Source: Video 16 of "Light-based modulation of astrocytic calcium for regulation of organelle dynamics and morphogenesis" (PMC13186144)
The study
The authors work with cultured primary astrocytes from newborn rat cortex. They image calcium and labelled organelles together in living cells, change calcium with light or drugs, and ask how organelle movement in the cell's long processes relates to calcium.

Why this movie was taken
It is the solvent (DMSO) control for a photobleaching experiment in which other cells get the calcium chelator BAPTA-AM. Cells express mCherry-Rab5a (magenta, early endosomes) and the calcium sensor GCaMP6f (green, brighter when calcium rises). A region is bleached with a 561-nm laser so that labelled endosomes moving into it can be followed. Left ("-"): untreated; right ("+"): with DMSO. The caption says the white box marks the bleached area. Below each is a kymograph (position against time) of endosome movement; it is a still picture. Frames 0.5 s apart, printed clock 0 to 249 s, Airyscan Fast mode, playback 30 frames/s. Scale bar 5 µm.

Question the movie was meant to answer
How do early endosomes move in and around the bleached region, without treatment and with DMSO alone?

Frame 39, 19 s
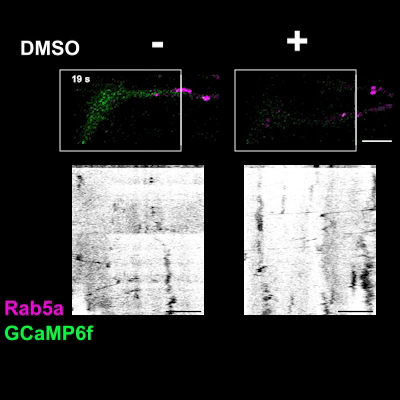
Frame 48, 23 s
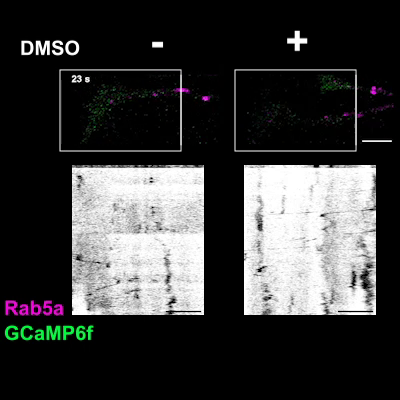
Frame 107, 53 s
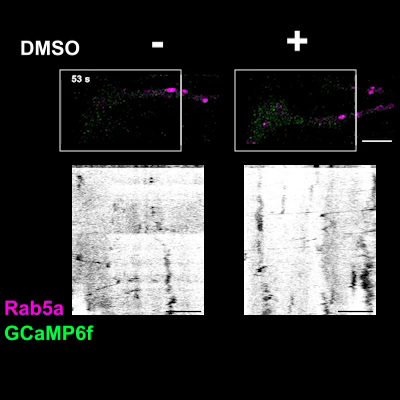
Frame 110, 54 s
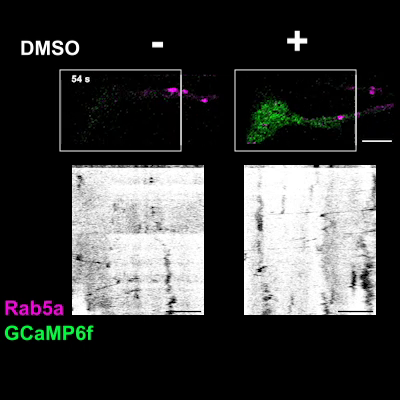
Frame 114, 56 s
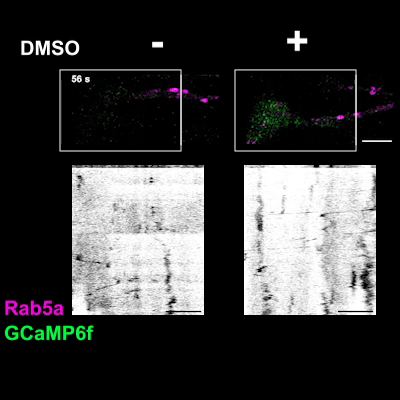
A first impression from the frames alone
Early calcium rises lie almost entirely inside the laser-bleached area and weaken near its edge. Frames: the rises at 19 and 91-92 s (untreated) and at 23, 28, 54 and 98 s (DMSO) fill process segments inside the box and fade near its border, close to the boundary or edge endosomes. Clear rises beyond the box come later: 147 s in the untreated outer process and 201 s in the DMSO outer process. No rise occurred in the 5 s before the bleach, but that baseline is too short to mean much. Established: intense light can trigger calcium signals in cells, for example through reactive oxygen species. Inference: the bleach may sensitise the illuminated ER or membrane, which would matter for a study relating calcium to organelle movement. Alternatives: the box may simply enclose the widest, most GCaMP-rich segments; bright Rab5a outside may mask weak GCaMP6f; or organelles parked near the edge may mark a real compartment border.

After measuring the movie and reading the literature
Calcium rises only appear tied to bleach box
In this movie 6 of 9 early calcium rises were seen only inside the drawn bleach box, but in other movies most rises cross the box edge and one confined rise fired at its site before any bleaching, so the pattern looks like ordinary local astrocyte activity seen through a box placed on its source.

What cannot be tested comes first. No movie has a sham bleach, a moved box or more than 5-6 s of baseline, so whether the bleach changes excitability slightly is open. What can be tested is whether the box bounds the rises.

In the main movie the rises are real, and the first reader's count is largely right: of 9 rises before 110 s, 6 are inside only, 2 are on both sides and 1 weak, single-frame rise is outside only. After 110 s it is 4, 3 and 1 of 8. The pattern is therefore not special to the early period, and rises involving the inside do not decline after the bleach (8, then 7, in equal halves).

The fade is real but gradual. At 54 s dF/F falls from 5-7 in the broad end to 0.4 outside, and at 91 s it falls to about 1 several micrometres before the edge; the shaft peaks later than the broad end. Bleaching reaches about 4 um beyond the drawn edge in the DMSO panel, so the two edges do not match. The box holds 90-92% of main-process pixels. In the untreated recording both channels step near 57 and 113 s, as a focus shift would give, and the outer shaft was dim during three of its four early rises.

The other movies are mixed but lean one way. Rises could be compared in four recordings. In untreated video 14, 2 of 2 cross the edge; in untreated video 15, 10 of 12 do. In video 18, 1 of 1 (resting) and 2 of 3 (lamp-stimulated) are inside only. Together 13 of 18 cross. The most telling case is video 18 resting: a swelling inside the later box fired at about 4 s, before the bleach, with the outside flat, and again at about 84 s. A confined rise at that site needs no bleach. One pair points the other way: in the lamp-stimulated recording a pre-bleach rise reached outside and a later one did not.

The source paper already reports hotspot-restricted resting rises and no effect of 565-nm lamp light, a gentler test than the bleach. Fig. 6D shows the experiment without calcium and suggests the two panels are one process before and after DMSO (inferred). Fig. S3 has no bleach box.

Seen: local rises that fade along a process, most of which cross the box in other movies. Inferred: hotspot position, box placement and focus explain the look. Untested: a small effect of bleaching on rate. The claim covers the recordings counted here, not astrocytes in general.

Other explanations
1. Bleach sensitises the illuminated ER or membrane (about 7%). For: 6/9 early rises inside only; rises 14-20 s after the bleach; the v18 local pair. Against: no decline of rate (8 then 7), 13 of 18 rises elsewhere cross the edge, v18 resting site fired before bleaching, red loss passes the drawn edge while calcium falls off before it. Paper's 565/30 lamp test found no change in event number (n=10, Fig. 1G), but that is a weaker, different light source than an 80% laser for 80 iterations.
2. Focus or sampling alone (about 6%). For: joint steps at 57 and 113 s. Against: fade also at 19.5 s and in DMSO at 55 s with the outer part visible.
3. Real compartment border with parked organelles (about 2%). Against: 147.5 and 99 s rises cross it; fall-off positions vary. Not tested against endosome positions.
4. Magenta masking green: rejected as the cause; the fade is in the green channel with red-saturated pixels left out.

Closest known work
Nearest, opened: PMC13186144 (the source; passages, Figs 1, 6, S3, review history). Same: hotspot-restricted resting rises in the same kind of cultured astrocyte. Differs: no comparison across the bleach box. What is left as new: only that the box does not bound these rises, a methods note.
PMC6726244 (opened, passages): spontaneous local calcium signals in fine astrocyte processes, modelled and measured in hippocampal culture, no bleaching.
PMC7721441 (opened, passages): hydrogen peroxide raises fly astrocyte microdomain transients through TrpML; makes the mechanism plausible, no bleaching.
PMC12440239 (opened, passages): blue/amber light gave no baseline change in wild-type control (15 cells, 1 mouse); different light and preparation.
PMC11649242, PMC2324058 (abstracts only): local versus whole-cell astrocyte calcium; femtosecond laser-evoked calcium in COS and GH3 cells.
No paper on 561-nm bleaching confining astrocyte calcium turned up in checks.

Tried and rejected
Magenta masking: traces without red-saturated pixels agree with raw. Splices: one near-identical pair, frames 491-492; the largest jump is the bleach. Post-bleach decline: not seen. Calcium edge equals bleach edge: not seen. My first v14 profile wrongly showed events stopping at the edge because the mask included the white box line; corrected in checks. The +/-5 px v15 bins in a check share this fault and were ignored. My earlier wording that every large v15 event spans the edge was too strong: 10 of 12 rises do. The 117 s "peak" in the untreated upper process is the focus step. v18 after about 85 s is frozen frames, but the rise at 84 s begins in the last live frames.

